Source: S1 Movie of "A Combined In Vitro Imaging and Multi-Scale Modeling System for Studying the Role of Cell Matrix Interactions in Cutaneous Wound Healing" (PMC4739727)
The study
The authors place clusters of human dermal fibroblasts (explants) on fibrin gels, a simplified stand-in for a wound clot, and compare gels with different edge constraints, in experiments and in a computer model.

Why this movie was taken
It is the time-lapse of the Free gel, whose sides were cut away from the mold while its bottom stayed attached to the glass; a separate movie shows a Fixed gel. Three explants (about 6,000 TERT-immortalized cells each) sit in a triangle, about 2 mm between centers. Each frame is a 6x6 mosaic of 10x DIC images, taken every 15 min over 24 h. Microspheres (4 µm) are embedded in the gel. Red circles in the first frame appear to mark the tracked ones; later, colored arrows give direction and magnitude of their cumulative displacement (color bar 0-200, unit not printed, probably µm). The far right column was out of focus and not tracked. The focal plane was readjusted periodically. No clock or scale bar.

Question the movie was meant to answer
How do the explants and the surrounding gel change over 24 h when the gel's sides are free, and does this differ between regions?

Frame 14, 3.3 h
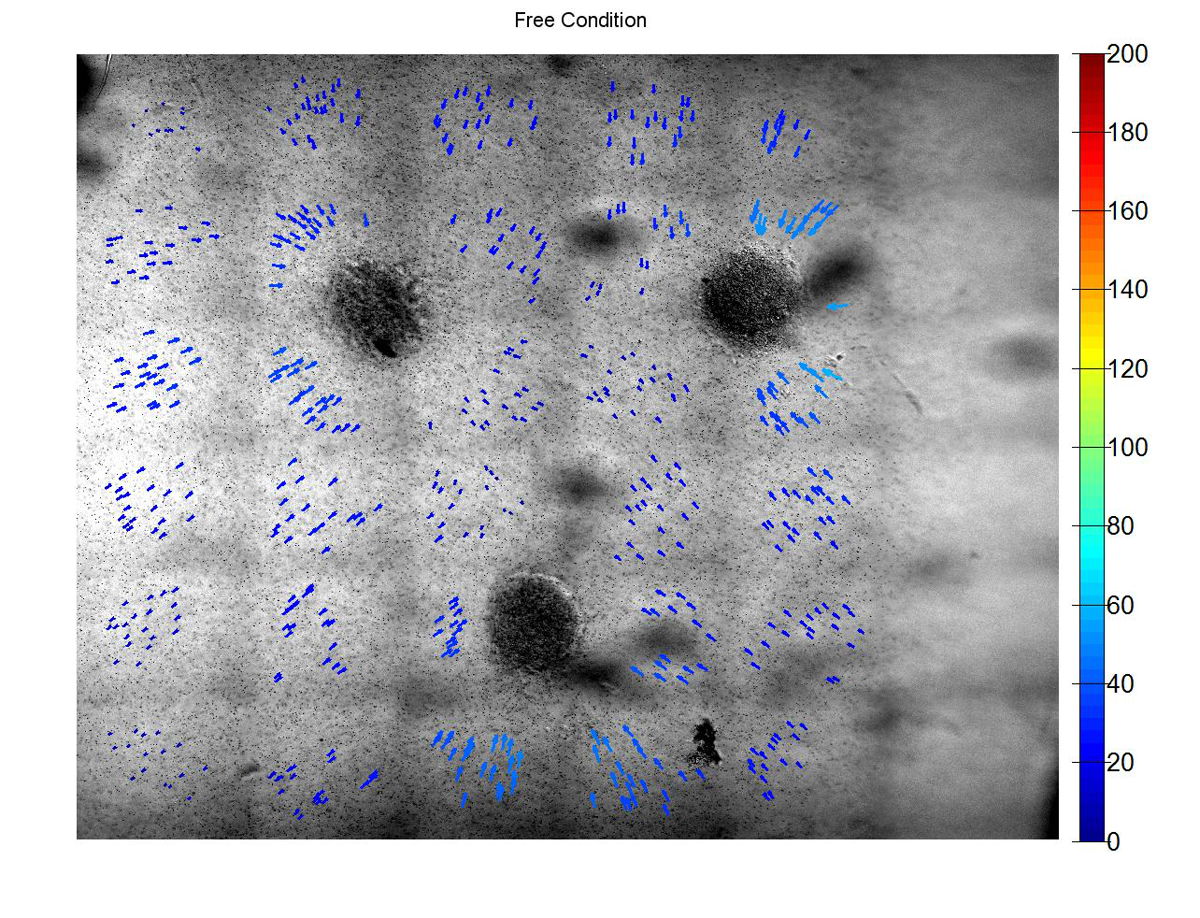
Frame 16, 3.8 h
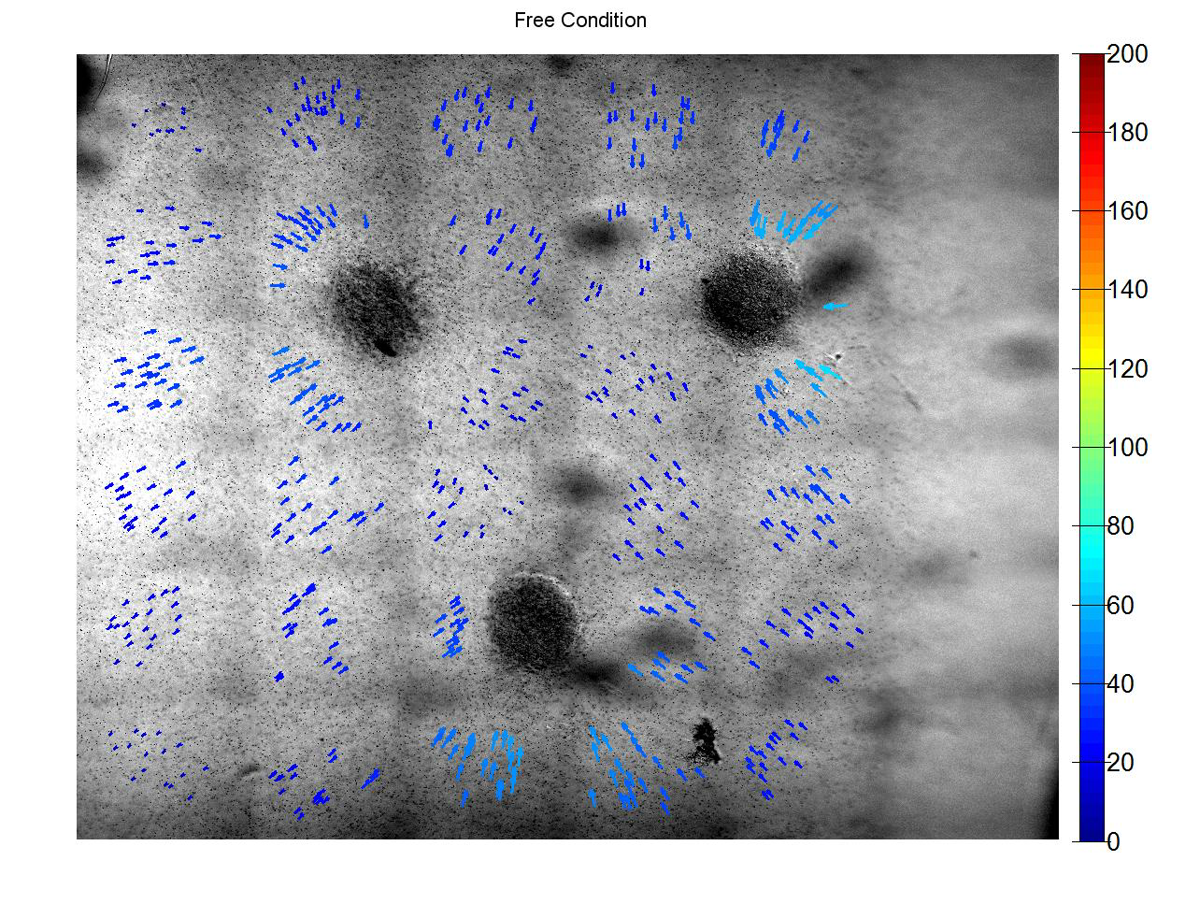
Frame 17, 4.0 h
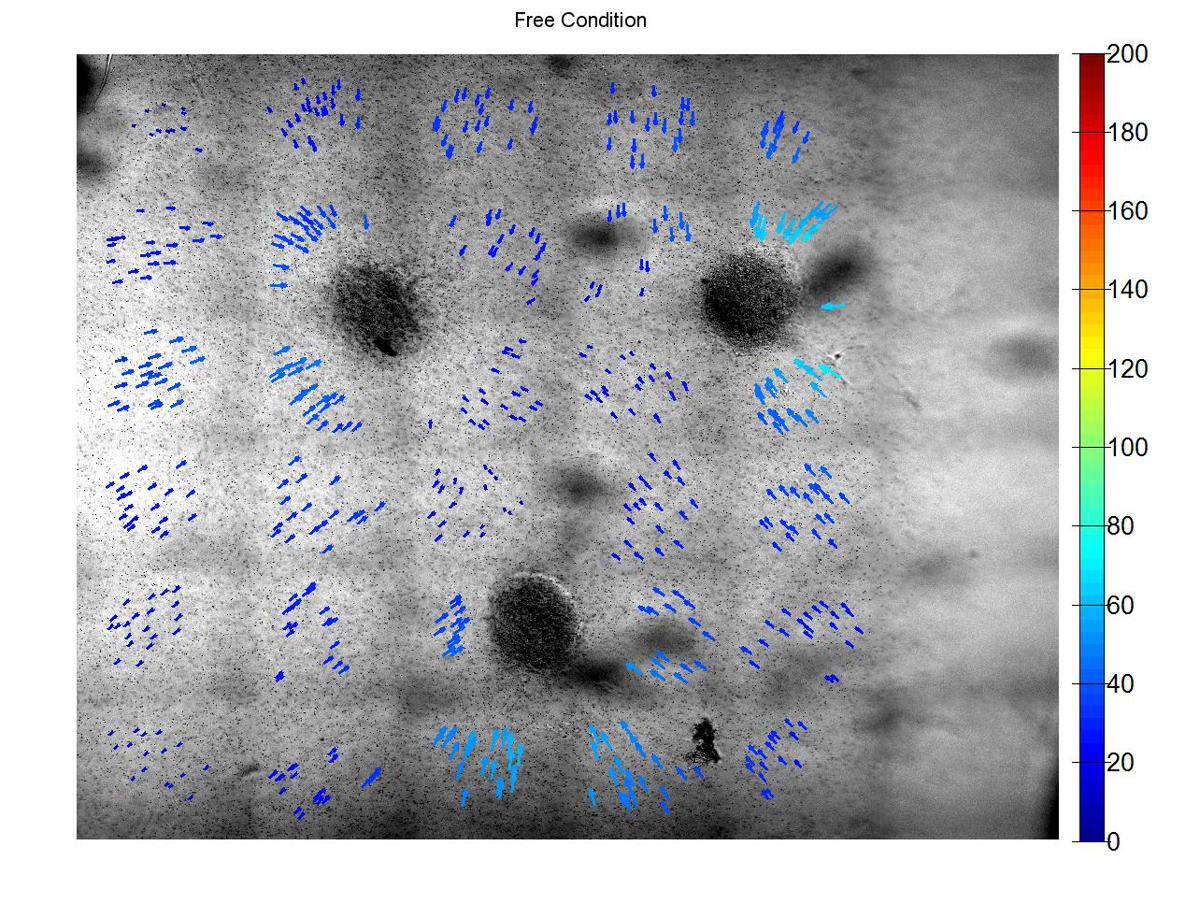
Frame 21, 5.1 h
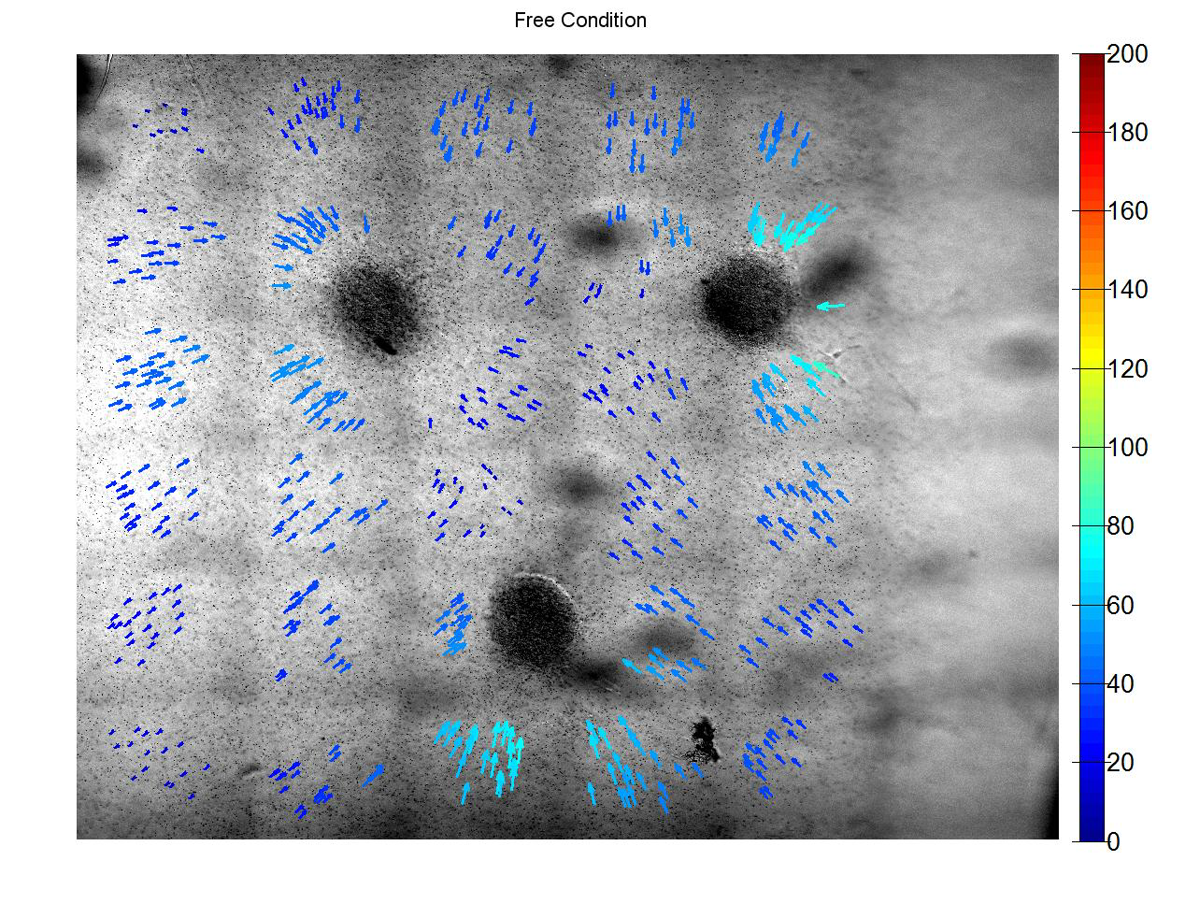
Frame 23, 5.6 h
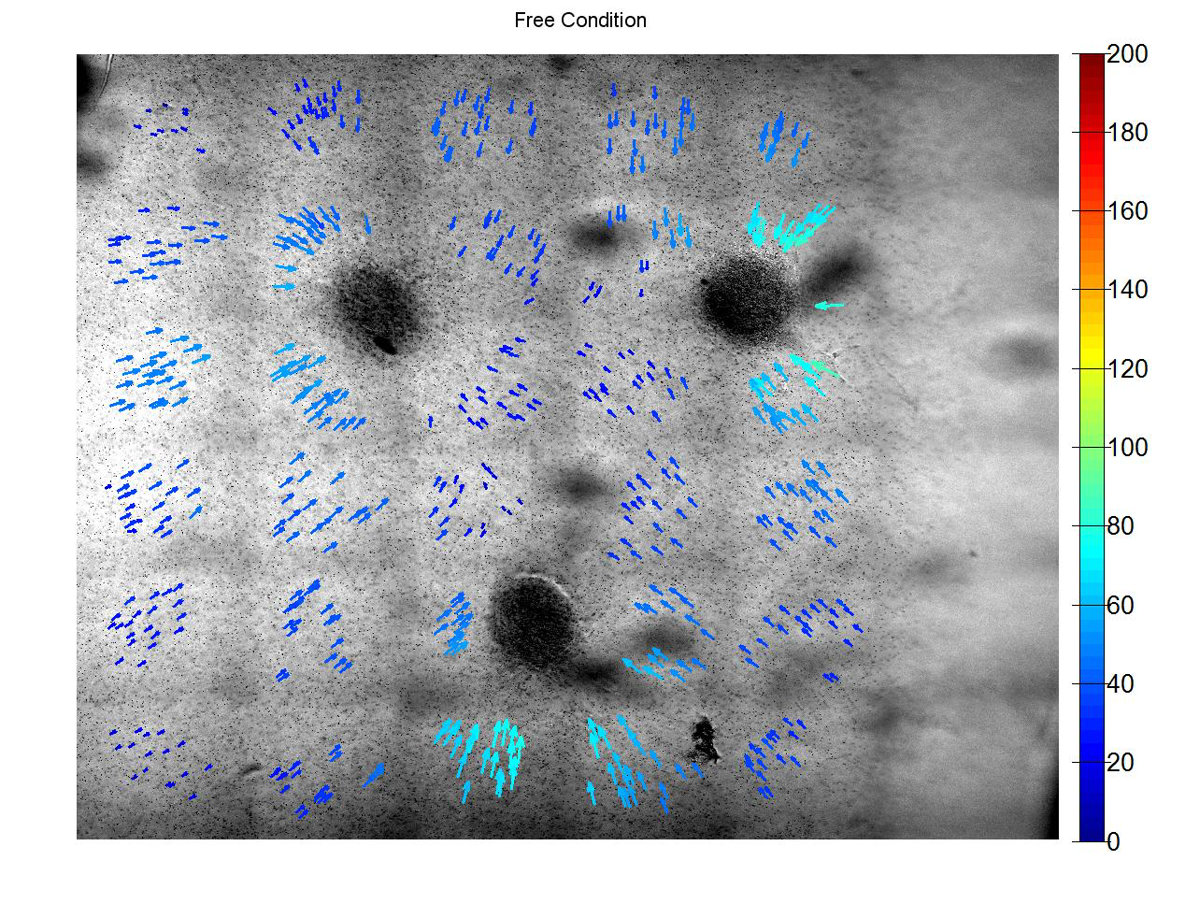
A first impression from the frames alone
Interior fibrin flows toward the upper-left explant, the one with the weakest outer haul, and none is seen moving down toward the lowest explant. Seen: most interior beads move up and left, and even the slow beads above the lowest explant have an upward component. The balance point therefore lies near the lowest explant's upper rim, not at the triangle's center. Yet the lowest explant has the largest outer displacement (about 180-198 at 24 h) and the upper-left one the smallest (about 91-121). Simple superposition of equal contractile centers would place the balance point near the middle. Inference: the upper-left explant may be the best anchored, so it acts as a sink while the other two are dragged toward it. Large outer displacement would then mark a mobile explant, not a strong one. A uniform gel slide or registration offset toward the upper left would look similar.

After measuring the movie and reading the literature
Gel between three cell clumps drifts toward one
In one fibrin gel, 75 of 80 points between three contracting fibroblast clumps moved up and left toward the clump that moved least, while the clump with the largest gel movement behind it was the most displaced clump and showed no larger local contraction signal; why the first clump stayed put is unknown.

Not tested: why the upper-left explant stays put. No movie rotates the triangle, and anchorage, stiffness, gel edges and traction were not measured.

Three equal clumps on a uniform gel should leave the fibrin at the middle nearly still, as in the authors' symmetric models. In this one Free gel it does not. I tracked the beads with the arrows masked and matched the paper's tile averages (r = 0.94). Inside the triangle 66 of 80 points move up and left at 3.8 h and 75 of 80 at 24 h. None of 465 sampled positions just above the lowest explant moves down at five times. The slowest place there stays at its upper rim but speeds up to 21 um of displacement, and another lies by the upper-right explant. The observation stands.

Image drift is not the answer: 6 of 8 marks move at most 1.3 pixels, and an imposed shift was recovered on those six. Removing a wide ring's translation and rotation leaves 70-71 of 80 points up-left, though it shrinks the mean shift. A real gel slide contributes.

The reader argued that large outer displacement marks a mobile explant. At 0.7 mm the mean inward displacement is 96, 100 and 85 um for the upper-left, upper-right and lowest explants; their travel toward the center is 18, 66 and 105 um. The lowest, with the largest outer displacement, has the lowest inward value at every radius tried and after removing shadowed areas. This supports the claim for that explant. Against it, the lowest explant's outline shrank most (to 0.74), and displacement is not force.

Good anchorage at upper left is weaker. Its outer profile is flat and the explant still moved inward. Equal-source models with a slide over-predict its travel, unequal strengths barely improve the fit (R2 0.926 to 0.934), and every model under-predicts the interior shift.

The Fixed gel repeats the leftward bias only partly. Early on, 435 of 465 positions above its lowest explant do move down, and after rigid subtraction just 22-28 of 60 interior points go up-left, although 47-51 still point best at the upper-left explant. That explant shows nearly twice the inward displacement of the others, so unequal strength may suffice there. A shared image direction leaves a set-up bias open.

The source plots these arrows (Figs 3, 4) and averages them by region (Fig 5) without describing the bias. It reports converging explants and blames unequal alignment on positioning or cell number. Six searches found nothing closer. A modest, single-gel refinement.

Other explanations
1. Gel slide or offset up-left. Test: marks and ring subtraction. For: ring drift (-10,-15) um; fits prefer about (-16,-20) um; equal sources plus a (-40,-40) um slide give 94% up-left. Ring subtraction cuts the interior mean from (-50,-46) to about (-40,-30). Against: 6 of 8 marks still; bias survives. A real gel slide over the glass would not move the marks and is limited only by the ring test, which is itself affected by uneven edges. 0.25 as main cause; certain contributor.

2. UL contracts more. Test: ring inward value and source fits. For: free-strength fits rank UL>UR>LO (647, 595, 485), unequal sources without slide still give 71% up-left, and in the Fixed gel UL's inward value is nearly twice the others. Against: in the Free gel UL and UR are equal at R = 110; R2 rises only 0.926 to 0.934. 0.25 in Free; the leading reading in Fixed.

3. Off-center triangle or uneven edge detachment (paper reports partial peripheral detachment). Cannot be tested: edges not mapped. 0.15, overlapping anchorage.

4. Shared set-up direction (tilt, dish). Not excluded: two gels, both toward image left.

5. Tracking or arrow artefact. Rejected. Bias from static shadows on ring values: no material change when removed.

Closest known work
PMC4739727 (source, opened) is nearest. Same: data, convergence, unequal alignment axes with unequal explant force already suggested. Left as new: direction of the interior motion and splitting each explant's travel from its local contraction, in one gel.

PMC10400639 (passages opened). Same: fibroblasts in fibrin coupled through matrix; leader/follower asymmetry in simulated pairs. Different: single cells, temporal correlation, not net displacement.

PMC7192581 (abstract only): spheroid contractility from matrix deformation; assumes spherical symmetry, collagen.

PMC6478854 (abstract only): far-reaching fibroblast deformation fields; about macrophage attraction.

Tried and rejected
First tracking run gave no output; rerun coarser. First centroids contaminated by shadows; areas excluded. Outer decay as an anchorage test was uninformative or against. Pure image drift rejected; the no-mark patches failed as a control (match 0.42, 0.86, shifts not recovered). Source models, equal or not, all under-predict the Free interior shift: best (-31,-35) against (-50,-47) um. Claims from the first draft withdrawn: balance point gone by frame 68; plain repeat in the Fixed gel. Far-right Free column left out.

